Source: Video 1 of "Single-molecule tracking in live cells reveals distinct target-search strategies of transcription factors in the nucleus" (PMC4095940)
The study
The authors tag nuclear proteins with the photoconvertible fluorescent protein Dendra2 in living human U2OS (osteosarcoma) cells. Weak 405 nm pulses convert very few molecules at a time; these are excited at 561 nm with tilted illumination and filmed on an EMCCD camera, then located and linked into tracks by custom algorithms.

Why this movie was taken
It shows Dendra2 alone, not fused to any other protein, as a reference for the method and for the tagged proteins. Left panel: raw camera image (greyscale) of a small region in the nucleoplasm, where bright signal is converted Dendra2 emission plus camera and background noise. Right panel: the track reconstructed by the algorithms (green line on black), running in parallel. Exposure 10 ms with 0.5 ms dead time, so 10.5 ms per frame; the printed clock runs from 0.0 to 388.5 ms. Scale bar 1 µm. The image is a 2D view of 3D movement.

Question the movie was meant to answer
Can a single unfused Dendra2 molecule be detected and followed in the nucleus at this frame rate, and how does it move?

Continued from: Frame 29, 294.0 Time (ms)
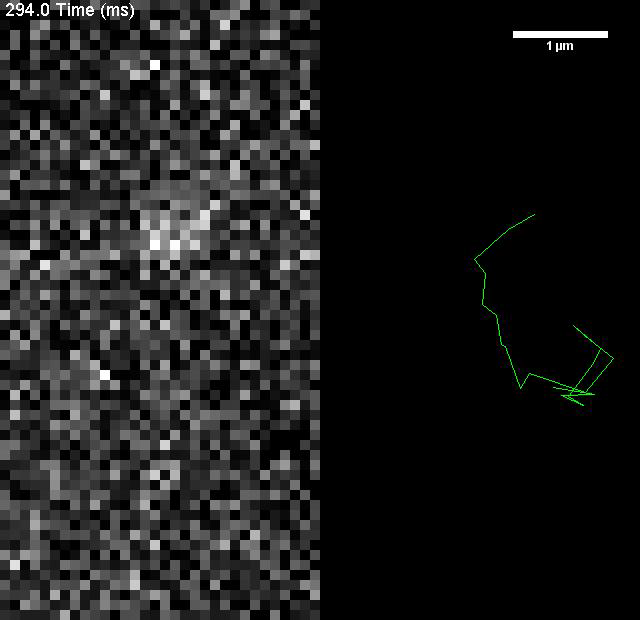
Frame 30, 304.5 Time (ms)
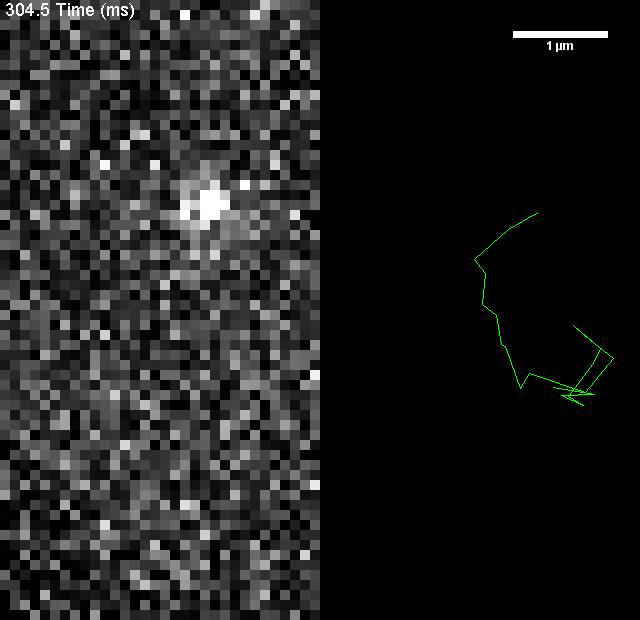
Dendra2 has moved on again and spent most of this exposure close to one place near best focus. Its signal centre has shifted roughly 0.4–0.5 µm since 294 ms, in the direction already drawn. The camera centre and track end differ by about 0.1–0.15 µm, within the error expected for such images. The arm seen at 294 ms pointed here, which supports my guess that the protein was leaving along it.

Its light is now among the brightest and most compact so far, a core about 0.3–0.4 µm across with fainter signal beside it. The next drawn step is only about 0.03 µm, below the likely position error, and awaits the camera. Together these make a brief stop or nonspecific contact more plausible than before. Still, at 3–5 µm²/s a step this short should appear about once in ten tracks of this length. A second compact spot in the same place would favour holding; a broad patch would favour wandering.

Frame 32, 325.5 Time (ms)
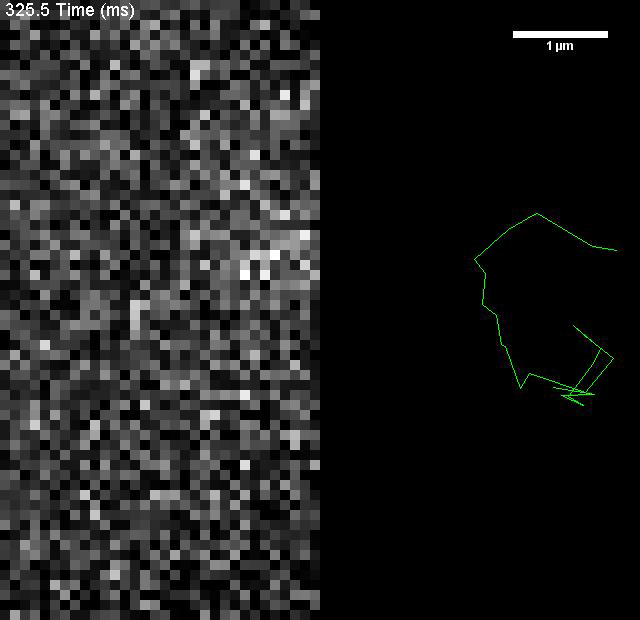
Dendra2 barely shifted its average position for one exposure and then made its longest confirmed step, so any contact was at most brief. At 315 ms the signal centre lies within about 0.1 µm of its 304.5 ms position, and its light is uneven and nearly as compact as before, with a fitted width of about 0.5 µm against 0.45 µm. The test I set is therefore not decisive. Chromatin-bound H2B in the same study is usually narrower, about 0.35 µm, but some of its exposures are as broad as these. A hold of up to about 20 ms remains possible, as does a free protein averaging to the same place twice.

By 325.5 ms the centre has moved about 0.7–0.8 µm, close to the track end drawn one exposure earlier, at 0.69 µm. Alone this step corresponds to roughly 11 µm²/s, but in a track of more than twenty steps one such jump is unremarkable at 3–5 µm²/s. The light is dimmer and spread over about 0.8 µm or more, probably from fast movement, defocus or both.

The newest step, about 0.26 µm, awaits the camera and would bring the protein close to the edge of the imaged patch, so the track could soon end without bleaching.

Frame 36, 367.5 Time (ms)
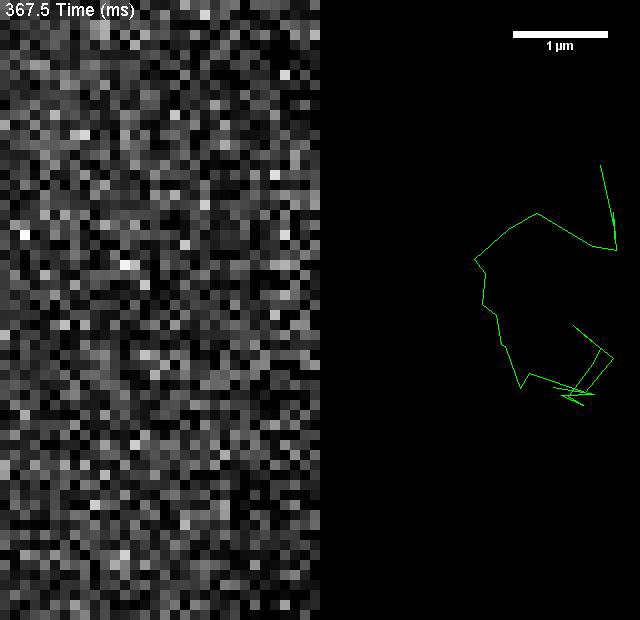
Dendra2 turned along the edge of the imaged patch instead of leaving it, then faded below the limit of detection. At 336 ms its weak signal confirms the predicted step of about 0.26 µm. At 346.5 ms faint, broken light has moved about 0.4 µm in a new direction, matching the turn already drawn. In that exposure the track also retraces the turned segment by about 0.3 µm, and at 357 ms a haze barely above noise lies at the patch edge within roughly 0.2 µm of this point. At 367.5 ms no spot can be told from noise.

The track gains nothing at 357 ms, as expected if the algorithm missed the molecule in the next, empty exposure. At 367.5 ms it draws one long segment, about 0.6 µm of it beyond the old line, that leads back to the retraced point roughly 0.8 µm away. It thus bridges one missed exposure and awaits the camera. Over two exposures 0.8 µm corresponds to about 8 µm²/s, within the spread expected of free diffusion.

The protein probably drifted out of best focus or spread its photons thinly while moving. Blinking is less likely for so short a gap, since Dendra2's slow dark state lasted on average nearly 90 ms in fixed cells (PMC4051587). A returning spot would argue against bleaching.

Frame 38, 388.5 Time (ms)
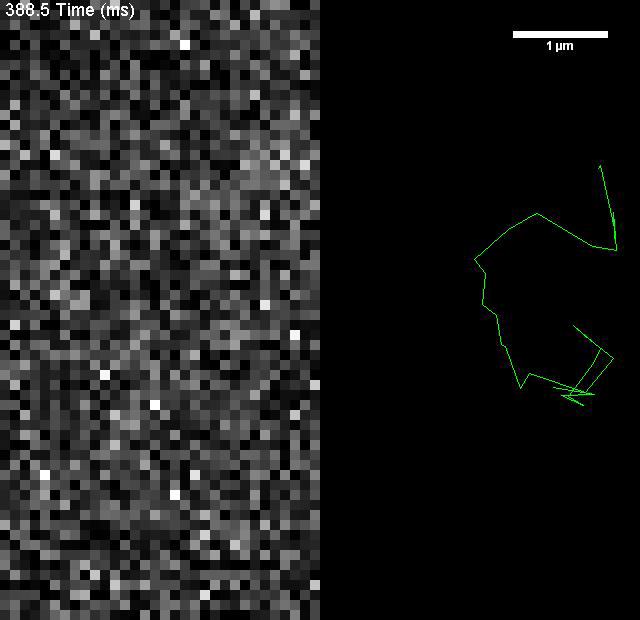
Dendra2 is probably fluorescent again after one exposure with no recognisable spot and one at the limit of detection, so it had not bleached. At 378 ms a cluster of bright pixels, clearly above noise, lies at the track end already drawn, about 0.5–0.6 µm from the 346.5 ms position. That supports a bridged gap, probably from defocus. A different molecule cannot be excluded, because faint patches elsewhere at 220.5 and 231 ms suggest that other converted copies crossed this field. The straight-line move from 346.5 ms, over three exposures, gives about 2–3 µm²/s.

By 388.5 ms its centre has shifted by only about 0.05 µm. Its light is now a weak haze about 0.6–0.7 µm wide, which suggests wandering or defocus rather than being held in focus, although a brief contact remains possible. The movie ends before bleaching or exit is seen.

One unfused Dendra2 was thus probably followed for roughly 290 ms across about 1.5 by 2.5 µm, with no lasting stop. Its motion fits diffusion at roughly 3–5 µm²/s, probably an underestimate for the population, because faster molecules are easier to lose and blur within an exposure shortens the measured steps.

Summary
Dendra2 alone is a small barrel protein with no known nuclear partner, so thermal collisions should carry it through the fluid between chromatin fibres. Weak 405 nm pulses convert few copies, which lets one be followed. Until 84 ms no converted molecule could be told from noise. At 94.5 ms one probably appeared, either newly converted or drifting into focus. By the track it moved back and forth within about half a micrometre until 136.5 ms, though a patch at 115.5 ms suggests a longer excursion. It left, and revisited the area at 199.5 ms. It then jumped 0.65 µm (210 ms), ran fairly straight until 273 ms, turned, and made its longest confirmed step, about 0.7 µm, by 325.5 ms. It was barely detectable at 357 ms, lost at 367.5 ms and probably returned at 378 ms. Its light was usually broader than that of chromatin-bound H2B in the same study (fitted width about 0.5 against 0.35 µm), because it moved during exposures, left best focus, or both. Faint patches elsewhere at 220.5 and 231 ms were probably other copies passing through. Over about 290 ms the molecule covered 1.5 by 2.5 µm, with no lasting stop.

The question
The movie answers detection clearly and motion partly. One unfused Dendra2 can be detected and followed at 10.5 ms per frame: spots at 126, 157.5, 210, 273 and 304.5 ms stand above noise and match the track, which is drawn one exposure ahead. Identity is least certain at 115.5 ms and across the gap at 367.5 ms. The protein turns often, mixes long and short steps (typically 0.3 µm, against 0.06 µm for H2B), and never stays put for several exposures, as free diffusion predicts. Roughly 3–5 µm²/s fits, but this is my estimate from one 2D track with blurred positions, and it is probably low for the population. Motion blur and loss from focus both hide fast molecules (PMC5809147), and GFP in other human nuclei gave about 20–87 µm²/s by fluorescence correlation (PMC2660426). The study's example of fast c-Myc, labelled 13.5 µm²/s, gives only about 2–4 from its single track. Brief contacts cannot be excluded.

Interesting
1. Dendra2 stayed detectable for about 290 ms. At 4 µm²/s and a focal depth of 0.7–1 µm, simulated molecules last this long, with at most one missed exposure, only about 0.2–2% of the time; a wall at one face of the focal layer raises this to about 7–20%. Selection of a lucky track or a nearby boundary such as the nuclear envelope could explain it. I am moderately sure the duration is unusual. Multi-plane tracking with the envelope labelled would test it.

2. Local reversals gave way to a straighter run from 220.5 to 273 ms. Chromatin could trap and channel the protein differently from place to place, but a five-step run this straight appears in about one in six simulated free tracks, so confidence is low. Turning angles from many tracks, with labelled chromatin, would test it.

3. Near-zero steps occurred at 231–241.5, 304.5–315 and 378–388.5 ms. They are as small as H2B's, and some of these spots are nearly as compact, so holds of about 10–20 ms are possible. Two or more such steps also arise by chance in about one in six simulated free tracks, so confidence is low. Millisecond stroboscopic pulses, compared with immobilised Dendra2, should separate compact stops from blurred motion.

